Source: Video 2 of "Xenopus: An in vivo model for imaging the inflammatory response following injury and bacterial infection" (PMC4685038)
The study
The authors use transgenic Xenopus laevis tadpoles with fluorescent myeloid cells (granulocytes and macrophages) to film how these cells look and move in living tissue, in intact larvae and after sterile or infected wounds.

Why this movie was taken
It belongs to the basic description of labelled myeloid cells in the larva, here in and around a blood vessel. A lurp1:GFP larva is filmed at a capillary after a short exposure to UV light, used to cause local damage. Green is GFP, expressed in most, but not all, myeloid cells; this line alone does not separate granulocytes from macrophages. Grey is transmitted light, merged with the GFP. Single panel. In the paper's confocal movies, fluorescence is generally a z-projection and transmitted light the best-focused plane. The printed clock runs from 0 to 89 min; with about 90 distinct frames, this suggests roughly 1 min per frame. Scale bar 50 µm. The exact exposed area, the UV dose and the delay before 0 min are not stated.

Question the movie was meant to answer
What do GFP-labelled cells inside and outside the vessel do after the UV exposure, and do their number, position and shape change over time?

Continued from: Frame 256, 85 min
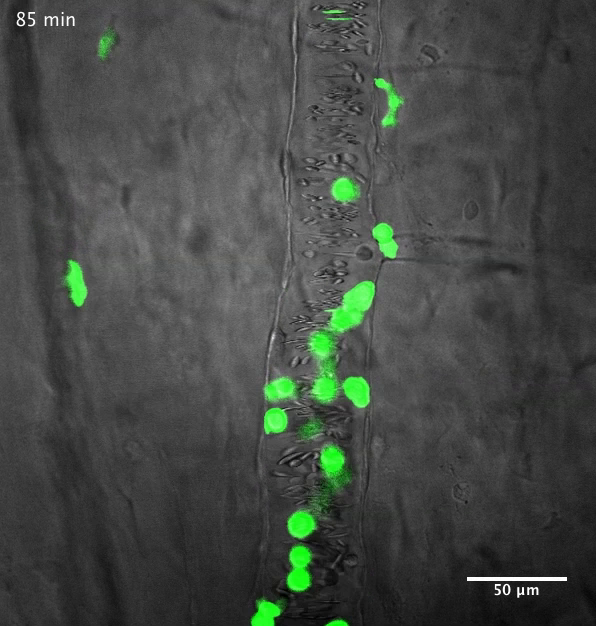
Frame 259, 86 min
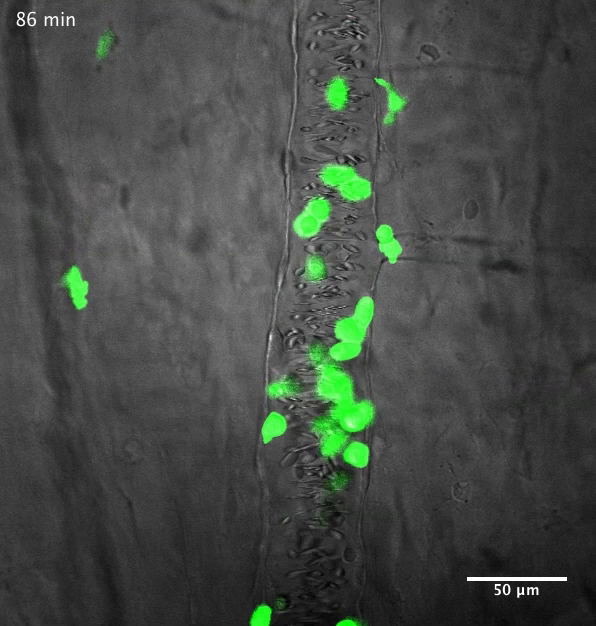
Slow-moving myeloid cells now appear well beyond the branch, so capture no longer looks confined to the crowded segment. About six lurp1:GFP bodies, including two touching pairs, occupy that stretch or face the branch mouth, against one a minute ago. Fresh arrival in the blood is the likeliest source, though repeated sampling of slow rollers could inflate the count.

In the crowded segment the total changes little, but cells regroup into a touching or overlapping band about 75 µm long near the branch-side wall. The oval cell, if the same one, has shifted about 7 µm away from the branch. The file of three is gone, as expected of passing rollers.

On the opposite wall, the sharp cell farther from the branch stays and tapers to a point along the endothelium, away from the branch, while the blurred body keeps the earlier cell's place. The point is opposite to those of the earlier tapered cells, so it may be a leading protrusion, or my inferred flow direction may be wrong.

The diapedesis candidate thins its knob to a fine tip still at the endothelium and gathers its body outside. The resident branch-mouth cell pushes a lobe across the mouth to the branch's other wall. The distant cell becomes lobed with little travel.

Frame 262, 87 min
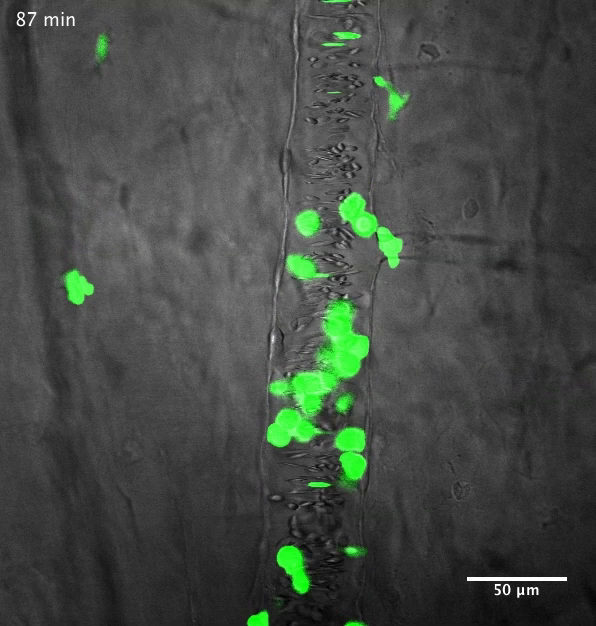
The vessel keeps exchanging its myeloid cells, and capture now reaches both walls. Below the branch the total changes little, at roughly fifteen lurp1:GFP bodies, but the band along the branch-side wall regroups into an oblique chain that crosses most of the lumen in projection. On the opposite wall, the tapered cell, if the same one, loses its point, rounds up and gains two touching partners, so that point was not a lasting leading protrusion. It may be an anchor catching rollers, although the contacts could be overlap. A small dim body still marks the place held earlier, nearer the branch.

Beyond the branch, the cell farthest from the mouth has gone, and streaks there show cells passing freely again. One rounded cell keeps its place after its partner leaves, while a pair now lodges beside the resident branch-mouth cell. It may be the earlier pair, rolled about 17 µm, which would fit flow toward the crowded segment. The resident itself now reaches about 4 µm past the branch's other wall line, so it is probably crossing over or under the branch rather than entering it.

The diapedesis candidate swells again into a knob at the endothelium, joined by a thin neck to its outer body. Contents probably shuttle through this neck without clean release. The distant tissue cell compacts with little travel.

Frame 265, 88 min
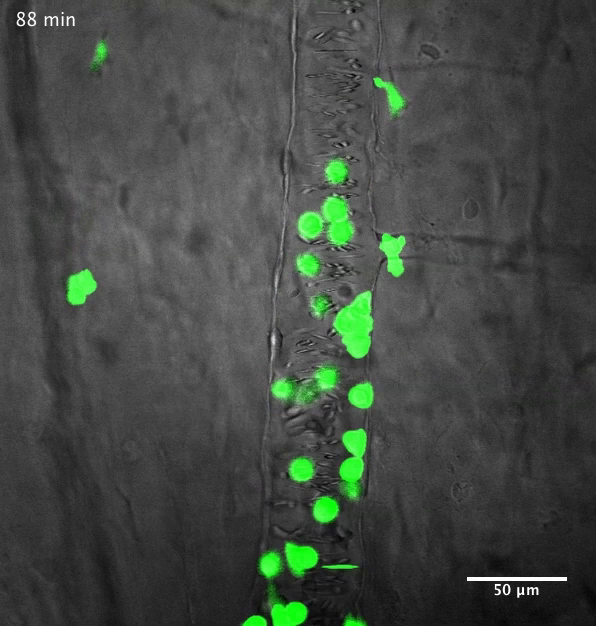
The myeloid cells let go of one another faster than they leave the vessel: the oblique lumenal chain breaks up within a minute, yet roughly fifteen or more lurp1:GFP bodies remain below the branch, many now single and round. The contacts were therefore transient, probably weak tethers broken by flow. A compact group about 33 µm long now sits against the branch-side wall.

The trio on the opposite wall has gone, so the tapered cell held for only about three minutes. A dimmer body stays nearer the branch where a cell has sat since 80 min; whether it is that cell or a replacement is unclear, so lasting adhesion there is possible. Farther along the branch-side wall, a pair and its dim neighbour keep their places, and one tapers toward its partner, consistent with arrest.

Around and beyond the branch, two rounded cells stay near the opposite wall. The pair beside the mouth is replaced by one about 10 µm deeper in the lumen, perhaps the same cells released. The resident branch-mouth cell extends blunt lobes and now reaches about 9 µm beyond the branch's other wall line.

The diapedesis candidate shrinks its knob and slims its body, but still touches the endothelium, so exit remains unproven. The distant tissue cell stays compact.

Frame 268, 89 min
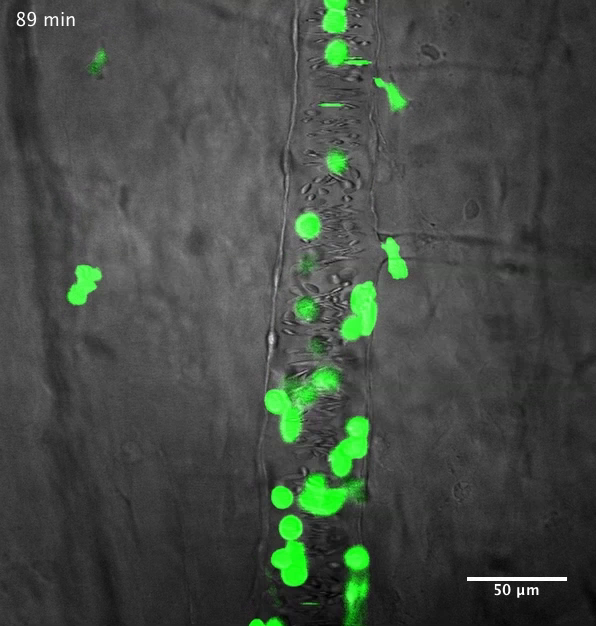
The vessel ends the movie with many captured myeloid cells but little stable arrest. Below the branch, roughly twenty lurp1:GFP bodies remain as rounded cells regroup near both walls and mid-lumen. The branch-side pair I thought arrested gives way to a trio angled into the lumen, weakening that reading. Only a few bodies, mostly dim and probably on an out-of-focus wall, hold their places from the minute before.

Beyond the branch, the lumenal trio breaks up but one rounded member stays. Three aligned bodies farther along may be arrivals or one slow roller sampled repeatedly; streaks show other cells still passing.

The diapedesis candidate slims but keeps its knob at the endothelium, so exit stays unproven. The resident branch-mouth cell has left its corner and spans the mouth, its larger half lying beyond the branch's other wall line. It is crossing over or under the branch, as a perivascular cell did earlier, or has left the lumen there. The distant tissue cell extends lobes again.

Over 89 minutes, intravascular capture rises in fluctuating waves without comparable tissue accumulation. This fits endothelial activation after UV, but such cells also roll and arrest where no injury is mentioned, and without an unexposed control the cause remains unproven.

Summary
Blood carries lurp1:GFP myeloid cells past an endothelium that can slow, hold or release them, while others crawl in the tissue. At 0 min, one cell adheres to the wall and two lie outside. The wall cell spreads by 12 min, contracts by 24 min, then shifts lumenward and dims by 48 min; a faint spot, probably the same cell, stays there to about 73 min. Capture rises modestly at 24–36 min, when blood seems to slow, and at 49–52 min, falling to a few cells by 60 min. Lumenal numbers then climb: about seven bodies below the branch at 67 min, a dozen at 79, twenty at 80, twelve at 83 and twenty again at 89. Clumps form and break within minutes, as expected if weak, probably selectin-like tethers fail before integrins stabilise, but a minority hold or crawl for 5–10 min or more. Slow cells appear well beyond the branch from 86 min. One cell shifts across the endothelial line between 61 and 77 min, but still reaches it at 89 min. Tissue cells keep crawling without gathering at the vessel.

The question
Partly answered. GFP cells inside the vessel increase greatly, in fluctuating waves. Most are round and gone by the next frame: between 79 and 89 min only about a fifth of those below the branch keep their place for a minute. In the same study's film of another vessel, rollers cover several µm or more each second, so rolling itself cannot be followed at one frame per minute. Outside, cells elongate, extend lobes and migrate, and few are added; a second tissue cell enters the field from 71 min. One probable diapedesis is seen, with exit unproven. Projection, depth shifts and repeated z-sampling prevent exact counts. UV causation is unproven: there is no unexposed control, and in that other film, with no injury mentioned, such cells already roll and arrest. This line cannot identify the cell types.

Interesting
1. Flow and lumen width change with time. Below the branch the lumen goes from about 45 µm at 0 min to 54 at 30–36, 45 at 60 and 51–52 at 79–89. The last widening, at constant flow, could cut wall shear by roughly 30% and favour tethering. But the earlier, larger widening, with slower blood, brought only modest capture, and erythrocytes beyond the branch stay strongly smeared after 37 min. Width alone is therefore a weak explanation; steady sliding of the tissue on one side, or a focal shift, could also move the wall. Confidence is low. Labelled endothelium, flow tracking and vasoactive drugs would test it.

2. The diapedesis candidate keeps its area as its lumenal part shrinks and its outer reach grows, then keeps or renews contact with the endothelium for twelve minutes after its body lies outside. In mice, neutrophil rears can stay trapped at the vessel wall, and CD31 helps release them (PMC10431918). Rear release may limit exit here too, or the cell may be probing back or lying over the wall. Confidence is moderate for contact, low for mechanism. High-resolution z-stacks with labelled endothelium and integrin or CD31 inhibition would help.

3. The branch-mouth cell enters the mouth by 48 min, sits astride one corner from about 58 to 77 min, then spans the mouth and reaches about 10 µm beyond the branch's other wall by 89 min. It may have left the lumen, or lie over the junction; a perivascular cell crossed the branch in projection at 33–36 min without entering it. Confidence is moderate for movement, low for route. Depth-resolved imaging would distinguish these.

